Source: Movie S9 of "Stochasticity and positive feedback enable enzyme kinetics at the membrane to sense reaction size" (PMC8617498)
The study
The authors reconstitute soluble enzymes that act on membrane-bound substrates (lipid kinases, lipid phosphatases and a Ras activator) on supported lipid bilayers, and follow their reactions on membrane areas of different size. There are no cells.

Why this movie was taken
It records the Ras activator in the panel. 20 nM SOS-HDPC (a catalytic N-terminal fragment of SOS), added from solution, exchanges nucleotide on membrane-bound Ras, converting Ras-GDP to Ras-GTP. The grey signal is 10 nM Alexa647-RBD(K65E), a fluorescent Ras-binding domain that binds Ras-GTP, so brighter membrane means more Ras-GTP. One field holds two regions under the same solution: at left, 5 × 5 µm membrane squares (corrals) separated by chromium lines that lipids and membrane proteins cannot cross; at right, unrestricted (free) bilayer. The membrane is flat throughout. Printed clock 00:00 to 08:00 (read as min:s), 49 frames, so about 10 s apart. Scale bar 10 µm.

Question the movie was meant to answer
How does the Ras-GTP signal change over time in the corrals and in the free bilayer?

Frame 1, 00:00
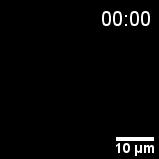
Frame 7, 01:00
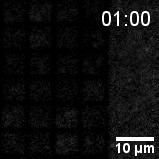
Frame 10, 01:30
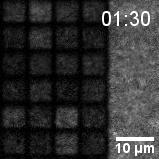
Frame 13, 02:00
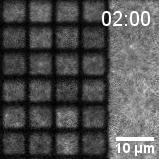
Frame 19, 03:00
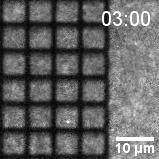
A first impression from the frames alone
Confinement shifts the average Ras activation later as well as scattering it. Frames: at 01:20 to 01:40 the free bilayer is brighter than the corrals, including the brightest leaders. Corrals differ strongly from one another, with steps at the chromium lines, then converge by about 03:00. The notes give half-rise at about 82 s on free bilayer and 89 to 118 s in corrals. Inference: random SOS arrival with each SOS working alone and the same average rate would scatter corrals around the free-bilayer course. A shift of nearly all corrals in one direction suggests that output from rare early SOS events helps engage further SOS, and that barriers keep this positive feedback local. Small membrane area would then slow the average reaction. The plateau offset of about a fifth is too small to explain the gap at 01:30, but regional differences in SOS binding are not excluded.

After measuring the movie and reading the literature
Small membrane patches switch on Ras later
In one recorded field, all 23 measured 5-micrometre membrane squares activated Ras later than open membrane under the same solution, which is the source paper's own published result; whether chance enzyme arrival alone explains so uniform a delay remains untested by experiment.

The observation is real and already published. In one field, 23 of 23 corrals reached half of their final Ras-GTP signal after the free bilayer: 107 s on average (SD 8, range 90-119) against 83 s. Corral-sized patches of free bilayer agree within about 1 s (SD), so sampling area is not the reason. The gap widens from 15 s at one-tenth rise to 39 s at nine-tenths, so it is not a fixed delivery lag. Before 60 s some corrals are level with or above free, at noise level.

The source paper states this result, cites this movie, and plots it in Fig. 3F and Fig. S2G. It scores low as a discovery.

What is untested comes first for the mechanism. SOS was not imaged, corral size was not varied here, and no feedback-dead SOS-HDPC was recorded. The support is comparative. PIP5K (23 of 23 corrals late) and PTEN (mean traces) are delayed; OCRL, SOScat and PTEN without its product-binding domain are not. SOScat counts against a feedback-only account, because it keeps feedback yet shows no delay; the authors attribute that to weak processivity. In all three negatives corrals are slightly ahead, so small grid-versus-free differences exist. OCRL corrals are equally dim but not late, which clears plateau dimness as the sole cause.

The first reader's inference has a gap: independent enzymes can also slow the average by exhausting their own corral. If that were all, the mean of -ln(1-x) would match. At 90 s it is 0.33 against 1.04, so depletion is disfavoured.

The rare-event part is open. At 60 s corrals had 0.42 of the free-bilayer product (95% 0.35-0.48) with CV 0.38. Of 3,045 simulations of simple well-mixed feedback, 1,015 had similar scatter and none delayed the mean by more than 2 s; every finite run delayed by over 15 s had more than twice the measured scatter. A shared 40-50% recruitment cut matched better, but through an extra free parameter.

Several things speak against leaning on this. Fig. 3F shows traces parting later than in the movie, some corrals in Fig. S2G lead, early frames are clipped, and spatial or multi-state SOS models were not run. The paper's own simulations do delay the mean, though their corrals straddle the large-area trace, and the authors call them minimal.

Seen: a uniform delay in 23 corrals of one field. Inferred: feedback as the main cause. Speculative: an added corral-wide deficit, which counting labelled SOS per area before 60 s would test.

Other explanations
1. Purely stochastic feedback, the paper's mechanism, with no added deficit: about 50%. For: the authors' own simulations slow the mean (Fig. 5) and some SOS-HDPC corrals in Fig. S2G lead the free trace. Against: in those simulations corrals spread widely and straddle the large-area trace; my simulations did not match delay and scatter together. The SI says its minimal model is not a literal fit and concedes the spread mismatch.
2. No feedback; processive SOS exhausts its own corral. Depletion alone can slow the mean, which the first reader's logic overlooks. Test: corral mean of -ln(1-x) should equal free. At 90 s 0.33 (SE 0.03) vs 1.04; at 60 s 0.052 (SE 0.004) vs 0.13. Disfavoured in 23 corrals; rare very fast corrals could be missed.
3. Shared corral deficit (SOS landing, Ras density) amplified by feedback: about 35%; see novel case. Plateau ratio 0.86 allows a somewhat lower Ras density, but OCRL has 0.84 and no delay.
4. Local delivery difference: no steady column gradient here, but one field and one grid edge cannot exclude it.
5. Display scaling or clipping: cannot explain the mid-rise gap after own-plateau normalisation; may distort values before 60 s and biases the early ratio by an unmeasured amount.

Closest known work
Nearest, opened: PMC8617498 (the source). Same observation, mechanism and enzyme controls. What is left as new is only a comparison of measured corral scatter with measured early delay, from 23 corrals in one field.
PMC5414354 (opened, passages): SOS on Ras bilayers in chromium corrals; rare highly processive SOS-HDPC molecules make some corrals very active; feedback mainly through recruitment. Same assay family; no corral-versus-free mean delay in the passages read.
PMC11480760 (opened, but matches were only references; abstract from search): SOS feedback arises from autoinhibition release; no area test in the abstract.
PMC4687633 (search abstract only): theory of size sensing by confined clustering; different mechanism.
Hansen 2019 PNAS (cited; not opened): kinase-phosphatase competition in corrals.

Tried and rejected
- Plateau offset as sole cause: OCRL has a similar offset and no delay.
- Steady left-right gradient: not seen.
- Fixed arrival lag: the gap widens from t10 to t90.
- Depletion without feedback: -ln(1-x) means disagree with it.
- A recruitment model with feedback saturating at low product and no basal rate delayed the mean strongly, but with CV60 above 4.
- Against my reading: among runs with matching scatter, early conversion fell to 0.65 of free at 60 s in the lowest case (partly fit misfit), so some early deficit without a long delay is possible.
- Failed: a check stopped at S4, redone crudely; the free-bilayer profile by distance from the grid was never obtained; a check's long-delay summary was NaN, recomputed in a check.
- Not run: spatial diffusion and multi-state SOS models.

